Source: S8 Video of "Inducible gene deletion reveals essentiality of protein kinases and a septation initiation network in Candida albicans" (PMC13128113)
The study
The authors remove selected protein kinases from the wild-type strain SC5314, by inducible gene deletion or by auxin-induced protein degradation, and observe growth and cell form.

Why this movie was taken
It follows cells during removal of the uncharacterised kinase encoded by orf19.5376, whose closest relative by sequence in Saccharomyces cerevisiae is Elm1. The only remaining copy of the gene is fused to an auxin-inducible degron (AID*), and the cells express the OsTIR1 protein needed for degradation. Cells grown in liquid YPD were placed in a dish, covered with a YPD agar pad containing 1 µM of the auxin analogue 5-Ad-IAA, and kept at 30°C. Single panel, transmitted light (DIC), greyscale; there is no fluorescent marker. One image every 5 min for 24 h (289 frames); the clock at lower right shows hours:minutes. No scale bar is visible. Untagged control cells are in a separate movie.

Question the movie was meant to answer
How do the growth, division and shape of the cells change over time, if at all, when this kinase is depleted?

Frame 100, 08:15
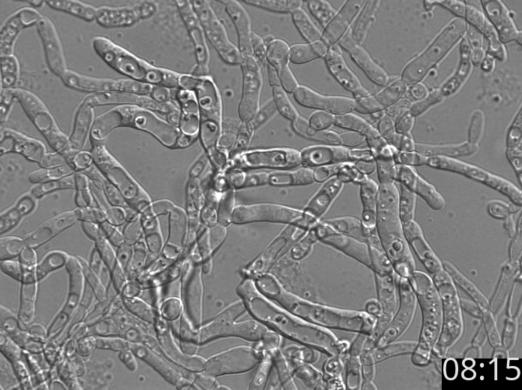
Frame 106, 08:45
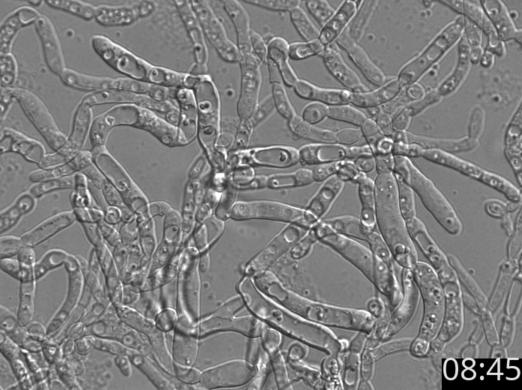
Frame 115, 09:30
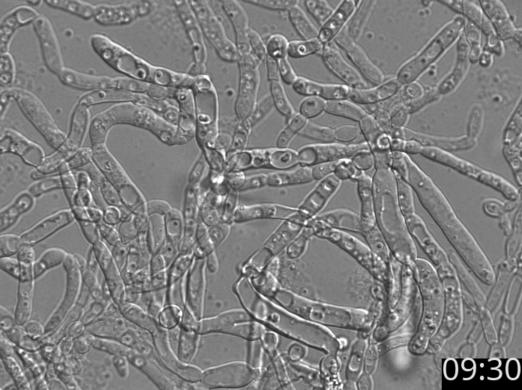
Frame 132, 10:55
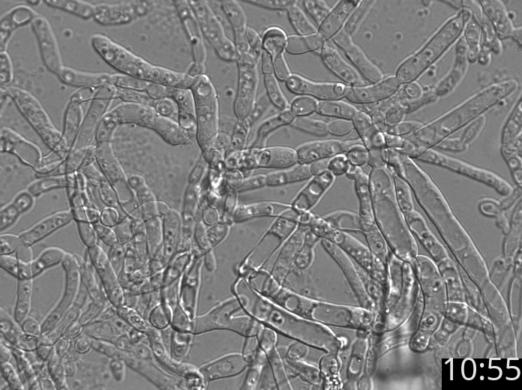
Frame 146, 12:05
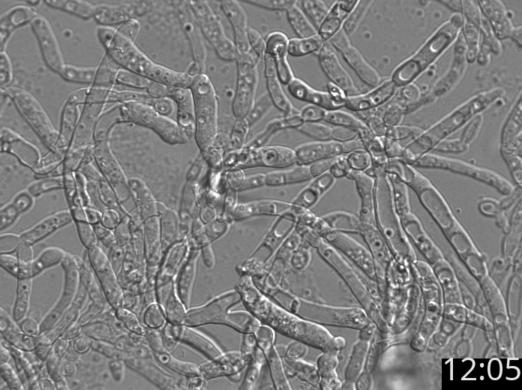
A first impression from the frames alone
A narrowed compartment springs back to full width when its internal membranes fail, so shrinkage may be more than a burst cell going slack. Seen: the lower arm narrows with sharp dark edges by 08:10 and stays that way for more than three hours around a clear interior. Between 11:35 and 12:05 it becomes granular throughout and visibly wider. The notes report an abrupt loss of dark edges and vacuole outline in the central chain at 10:05-10:10. Known: a wall that has only lost turgor relaxes to its unstressed size, whereas water loss from a membrane-bound cell can pull the wall further inward (cytorrhysis). Inference: the narrow state may be a sealed, water-depleted cell holding its wall inward, with the wall recoiling once the membrane breaks. That would separate 'volume loss with membrane intact' from 'death' and would count against simple open rupture in the narrowed compartment. Swelling of released contents is an alternative.

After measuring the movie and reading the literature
Shrunken compartment narrows again, not widens, when failing
One shrunken compartment of a kinase-depleted Candida filament was reported to spring back to full width when its membranes failed, but when it turned granular it became about 10% narrower within one 5-minute frame, and none of the six compartments measured sprang back abruptly.

What is missing comes first. No dye, membrane marker or zero-turgor calibration exists here, so membrane failure, resealing and turgor are inferred. All calls were spent, and S8 Fig and reviewer response s034 remain unopened.

The question was whether a shrunken compartment springs back when its membranes fail, which would mean that a sealed, water-depleted cell had been pulling its wall inward. The compartment is the lower of two parallel arms in a filament depleted of the orf19.5376 kinase.

The described appearance is there. At frames 96-99 the arm narrows, its edges sharpen and a bright knob appears at its right end. A clear interior persists to frame 141; at 142 (11:45) the arm is granular.

The width does the reverse of the report. It goes from about 23 px to 21, recovers to about 22-23, then drops to about 20 in the frame of the change on 4 of 4 usable transects, with both walls moving inward. Drift is negligible and the change is confined to the arms and connected chain. By peak distance the final width lies below the narrowed width on all four; by outer width L0 is equal. The impression of widening probably comes from softer edges (inference).

This cannot be turned into a rule. Of six compartments measured in this movie at loss of internal outlines, three narrow, two hardly change and one (ctlA) widens by 0.5 px and then slowly by nearly 2 more. None gains 1 px or more abruptly. Upr and M also gain slowly afterwards. In M and ctlA the narrowest state is below the later width, and a hand-read S3 arm agrees. A drawn-in wall is thus not excluded there, but M and the S3 arm regain width before outlines are lost.

The best account of the lower arm is staged pressure loss: partial, then larger. One S7 arm supports an initial tip leak, since particles appear outside the tip as the arm appears to narrow with its vacuole outlined (by eye). One S3 chain narrows in a single frame and becomes granular much later. S9 forms no filaments, so it is no matched control.

The upper arm and chain change in the same frame as the lower arm, but only the lower arm is seen to turn granular then. Incomplete septa, reported in the paper, could link them; this is untested.

The paper reports eventual lysis and shows this field to 10 h. The stages are not described in the passages I read. The recoil as written is not real for this arm.

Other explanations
1. Wall held inward by a sealed cell, recoiling when the membrane breaks: about 4% for the lower arm. Against: 4 of 4 usable transects narrow at 142. For, elsewhere: M, ctlA and the S3 arm have a narrowed width below their final width. But M and S3 regain width before outline loss, and ctlA gains only 0.5 px at the loss and the rest over about 1.7 h. None springs back. Not excluded as a slow effect.

2. Complete open rupture at frame 97: about 8%. Against: a clear bounded interior lasts 3.6 h and more width is lost later. No dye test.

3. Air or meniscus pocket around the chain, later rewetted: about 10%. For: simultaneous edge change along connected compartments. Against: vacuoles rearrange and contents turn granular. Not tested directly.

4. Local focus or height change alone: about 8%. Against: no global change, and opposite walls move inward in two arms. For: shifts at 106-107 and contrast loss near 155-157.

5. Swelling of released contents: about 1% at 142, since width falls; it could contribute to the slow late gains in ctlA, Upr and M.

Remainder (about 4%): other causes.

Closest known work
Only the source, PMC13128113, was opened (by keyword): same strain and lytic end point; left over are the width course of this arm and the staged sequence.

The rest were seen only as search openings, not opened:
- PMC10274794: turgor in budding and fission yeast from isotonic points; no mutant lysis in the opening.
- PMC4844282: plant plasmolysis; protoplast leaves the wall, whereas here the wall narrows.
- PMC5519613, PMC2695808: septa and compartment independence in filamentous fungi; other organisms.
- PMC13564130, PMC10950784: plasma-membrane damage in budding yeast; imposed damage.
- PMC7299981: C. glabrata elm1 deletion, elongated cells with thicker wall.

Six searches of titles and abstracts found no paper on this staged sequence; with none opened, novelty of the sequence is not established.

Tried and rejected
Wider at failure for the lower arm: rejected by two width definitions on 4 usable transects. Global drift and field-wide focus: rejected. Not used: L3 step, R3, early ctlA, and Upr before frame 107 in a check (wrong edge; corrected). S3 automatic tracking failed because the arm rotates and is overlapped; read by eye instead. ctlA was meant as an unaffected control but had its own event; ctlB shows no step at 142 (11.6, 11.5, 11.4 px at 141-143) and is the only working control transect. My earlier wording that both arms fail in the same frame was too strong: both change, only the lower becomes granular at 142.

